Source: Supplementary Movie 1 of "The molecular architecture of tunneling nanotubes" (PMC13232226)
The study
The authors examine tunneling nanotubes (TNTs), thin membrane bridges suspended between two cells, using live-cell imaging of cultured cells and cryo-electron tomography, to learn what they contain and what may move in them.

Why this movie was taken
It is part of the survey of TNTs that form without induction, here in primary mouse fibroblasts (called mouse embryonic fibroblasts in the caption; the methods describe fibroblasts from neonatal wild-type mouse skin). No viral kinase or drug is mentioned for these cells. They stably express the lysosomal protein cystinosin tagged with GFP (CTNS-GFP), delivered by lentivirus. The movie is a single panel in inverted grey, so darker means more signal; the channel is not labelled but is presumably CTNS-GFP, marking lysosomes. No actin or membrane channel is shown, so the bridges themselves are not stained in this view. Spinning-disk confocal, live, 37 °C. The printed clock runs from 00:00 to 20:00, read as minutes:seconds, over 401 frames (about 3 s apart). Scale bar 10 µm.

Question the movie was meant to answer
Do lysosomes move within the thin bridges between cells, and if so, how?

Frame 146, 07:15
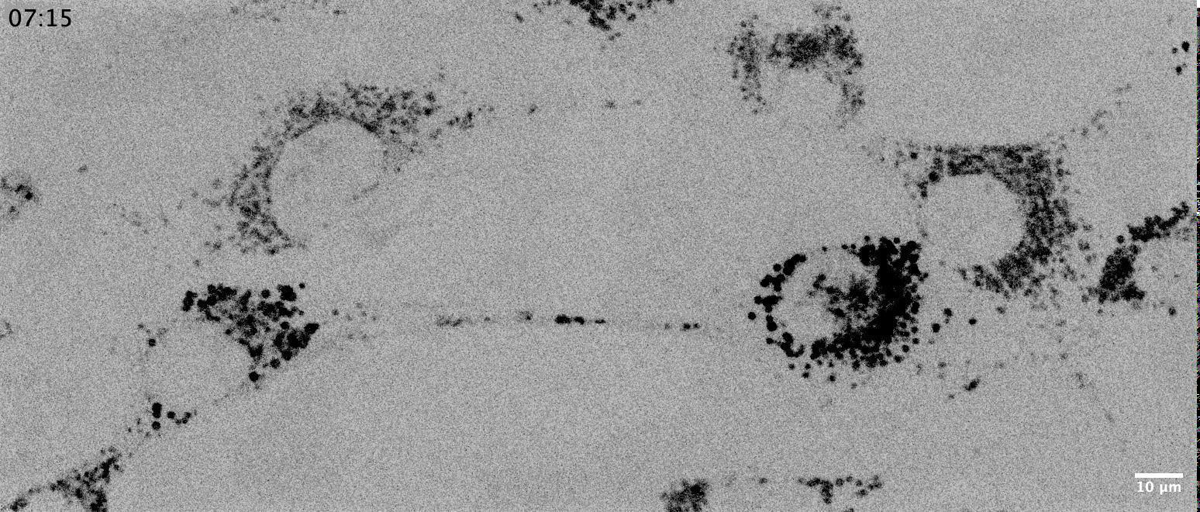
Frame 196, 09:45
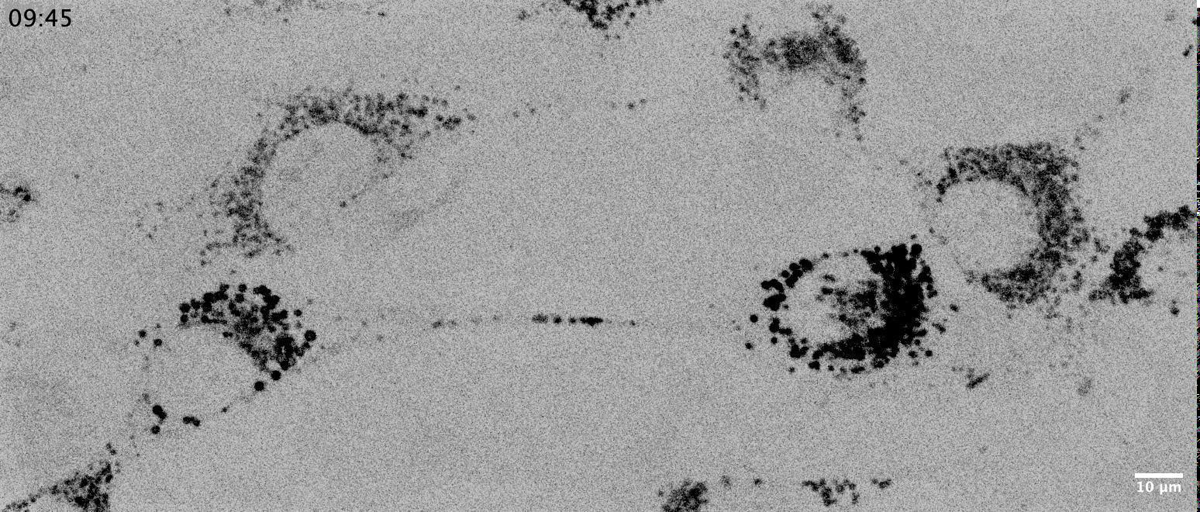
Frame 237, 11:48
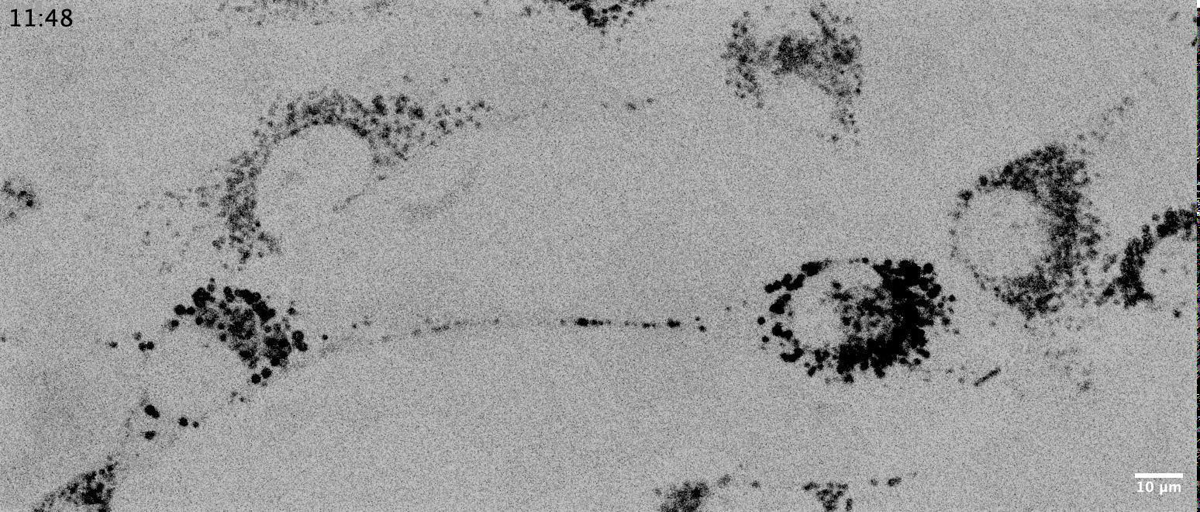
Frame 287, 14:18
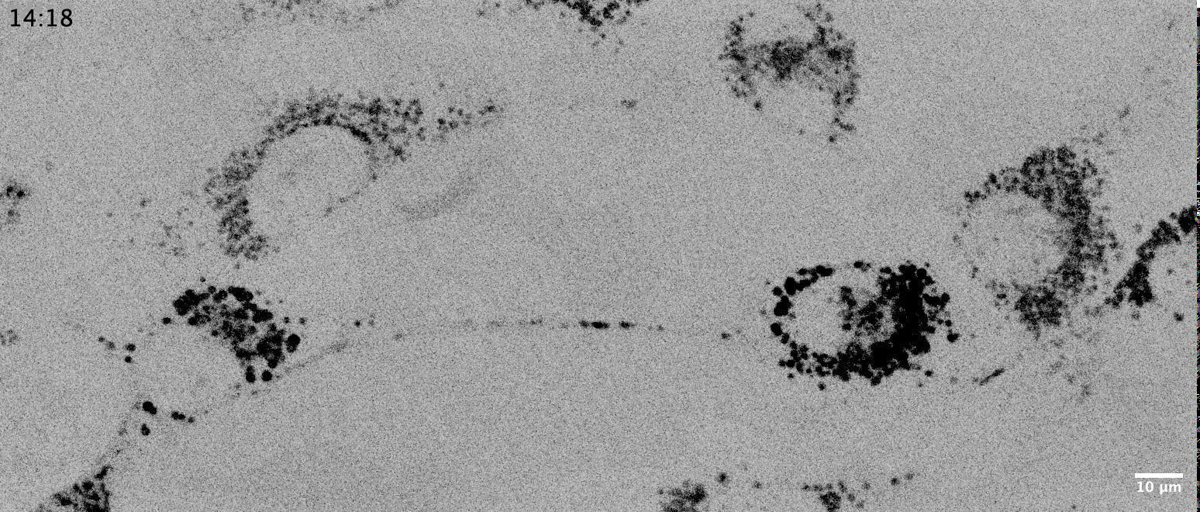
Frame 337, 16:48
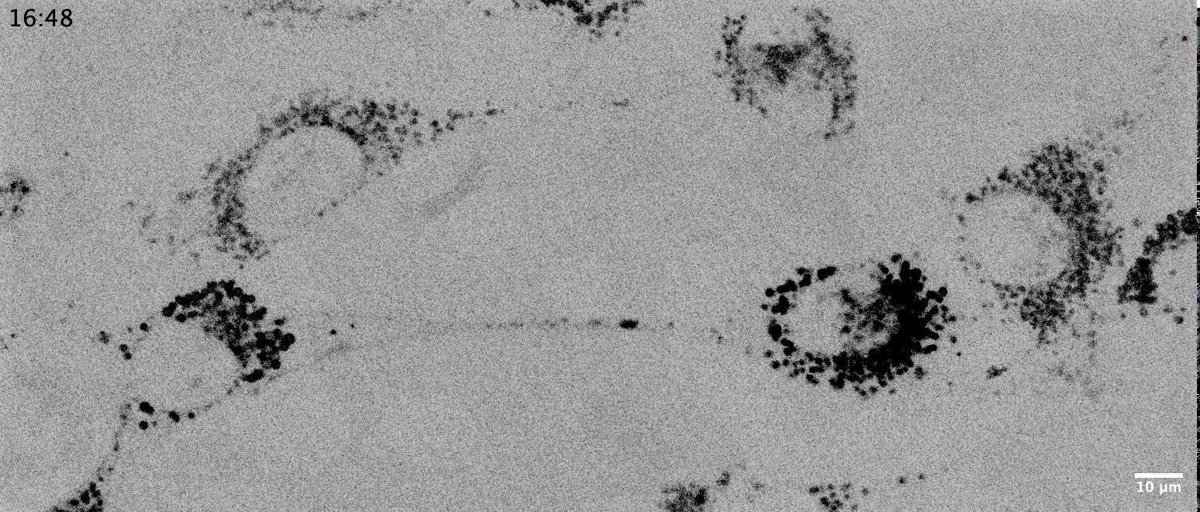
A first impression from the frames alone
Recoil may deposit a lasting clump of strongly labelled lysosomes on a previously bare side of the nucleus. Seen: before the break, the nuclear side facing the link has few lysosomes. Just after it, several lysosomes darker than most of that cell's own sit on this shoulder, and beads remain along the nuclear edge to the end. Inference: the snapping strand probably swept its cargo into the cell body as a compacted group. If any of it came from the other cell, rupture would be a route of organelle delivery that needs neither motors nor an open far end. Regrouping of the cell's own lysosomes is equally possible.

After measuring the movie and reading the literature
Snapped cell bridge dropped no clump by nucleus
In the one rupture filmed, the dark lysosomes that stood out beside a fibroblast nucleus after a long bridge snapped were mostly already in that cell and were pushed together as its edge sprang back, rather than being delivered by the snapping strand.

The upper link between two fibroblasts snaps at frames 136-137 (06:45-06:48); it is the one rupture examined. The right-hand cell springs away: its lysosome cloud, nearly still for ten frames, shifts 1.8 px at frame 136 and 9.4 px (about 2 µm) by 146, while the neighbour stays put. Two very dark lysosomes then stand out on the upper-left shoulder of the nucleus, facing the lost link. The first reader saw a genuine change.

What could not be tested comes first: there is one colour, one event, one plane and a clipped display, so neither the origin of every bead nor an exact mass balance can be had.

The deposition account still fails for the clump. The shoulder was not bare: it holds 17-18 lysosomes at frames 30, 120 and 130, and 14 at 146. Of the five dark shoulder beads at frame 146, four link one-to-one back through the break to frame 130-131; the fifth links to frame 137, with a spot already in its place at frames 134-136. Tracked dark beads move 22-28 px while the cloud moves about 9, so the flank is compressed. The outer band loses signal and the inner band stays flat.

Timing agrees. The strand's visible fragment recoils 71, 42 and 23 px per frame, slowing and fading, last detected at frame 139 some 31 µm short of the main bead. That bead was already 123 at frame 135 and 144 at 138. In the kymograph the strand's lines stop near x = 780 and the shoulder's run unbroken.

Three results pull the other way. The main bead's local signal doubles (6278 to 13096); half of that rise precedes the recoil, but half does not. None of the ten fainter beads could be traced to frame 130, so dim cargo among them is not excluded. And one dark bead may persist to the end, though by frames 300 and 401 the flank window's darkest spot (96-99) is below the cell's own median. Sharpness is steady across the break, so whole-cell refocusing is not the cause; local crowding or thickening is inferred, as is tension release.

Nothing found in the searched text, Fig. 1b or Extended Data Figs 1 and 5 reports this event; Fig. 1b's kymograph is of the lower bridge. Sampled frames of the other movies show no rupture. Breakage as cells separate is known. What remains is one cell's own dark lysosomes carried along by retraction, which is ordinary.

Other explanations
1. Strand cargo makes the dark clump (about 3%). For: direction, rough timing, and the doubled local signal of the main bead. Against: 4 of 5 dark beads pre-exist, the darkening starts before the recoil, and the visible fragment stops being detected 31 µm away.
2. Some dim strand cargo entered the cell out of focus, perhaps as some of the faint beads (not excluded, not seen). For: none of the 10 faint beads links back to frame 130, and one faint line moves inward near x = 865-890 after frame 140. Against: corridor signal falls from 4.0 to about 0.5 after the break with no travelling pulse. One colour cannot say which cell it came from.
3. Focus or thickness change alone (about 7%). Against a whole-cell focus change: sharpness of the right cloud is 33.1, 33.8, 33.6, 34.6 across the break and the other cells are likewise steady. A local height change of the flank is not excluded and would help explain the doubling.
4. Stage drift or splice: excluded, as the neighbouring cell stays within 1 px.
5. Motor-driven clustering: may contribute, since the main bead was moving inward and darkening before the break; not separable here.

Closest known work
Nearest opened: PMC9551289 (passages read). TNTs in HEK293 cells bear axial load as cells separate; unstable ones lengthen faster, with a threshold near 0.5 µm/min. Same: link rupture as cells pull apart. Differs: the passages read do not follow organelles after rupture. Left as new: only a description of one recoil with own lysosomes carried along.
PMC6787037 (passages read): organelle trafficking from macrophages to Ctns-/- fibroblasts. Same: lysosome exchange via TNT-like protrusions. Differs: no rupture in the passages read.
PMC13193222 (passages read): nanotube transfer of DNA; nothing on bridge rupture in the passages returned.
PMC6863396 (not opened, search opening only): membrane tension and rear retraction; not lysosomes.
PMC10718147 (not opened, search opening only): retraction fibres break and leave migrasomes for uptake; a breakage-linked delivery route in a different structure.
No paper on rupture-driven organelle deposition appeared in the searches, but that effect is not seen here either.

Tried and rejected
Fixed-window intensity was rejected because the cell leaves the window and the background flickers by a few grey levels; replaced by cloud-following windows. Nearest-maximum trackers from (908,182) and, backward, from (921,185) merged onto neighbours and were not used; one-to-one linking replaced them. It breaks for faint beads, so it says nothing on their origin. Strand mass balance was not decisive: the strand's signal is comparable with the cloud's scatter of 13-58. Positive check: the detector finds the recoiling fragment at peaks 57-69 in frames 137-138, so a comparably bright in-focus arrival would have been detected.

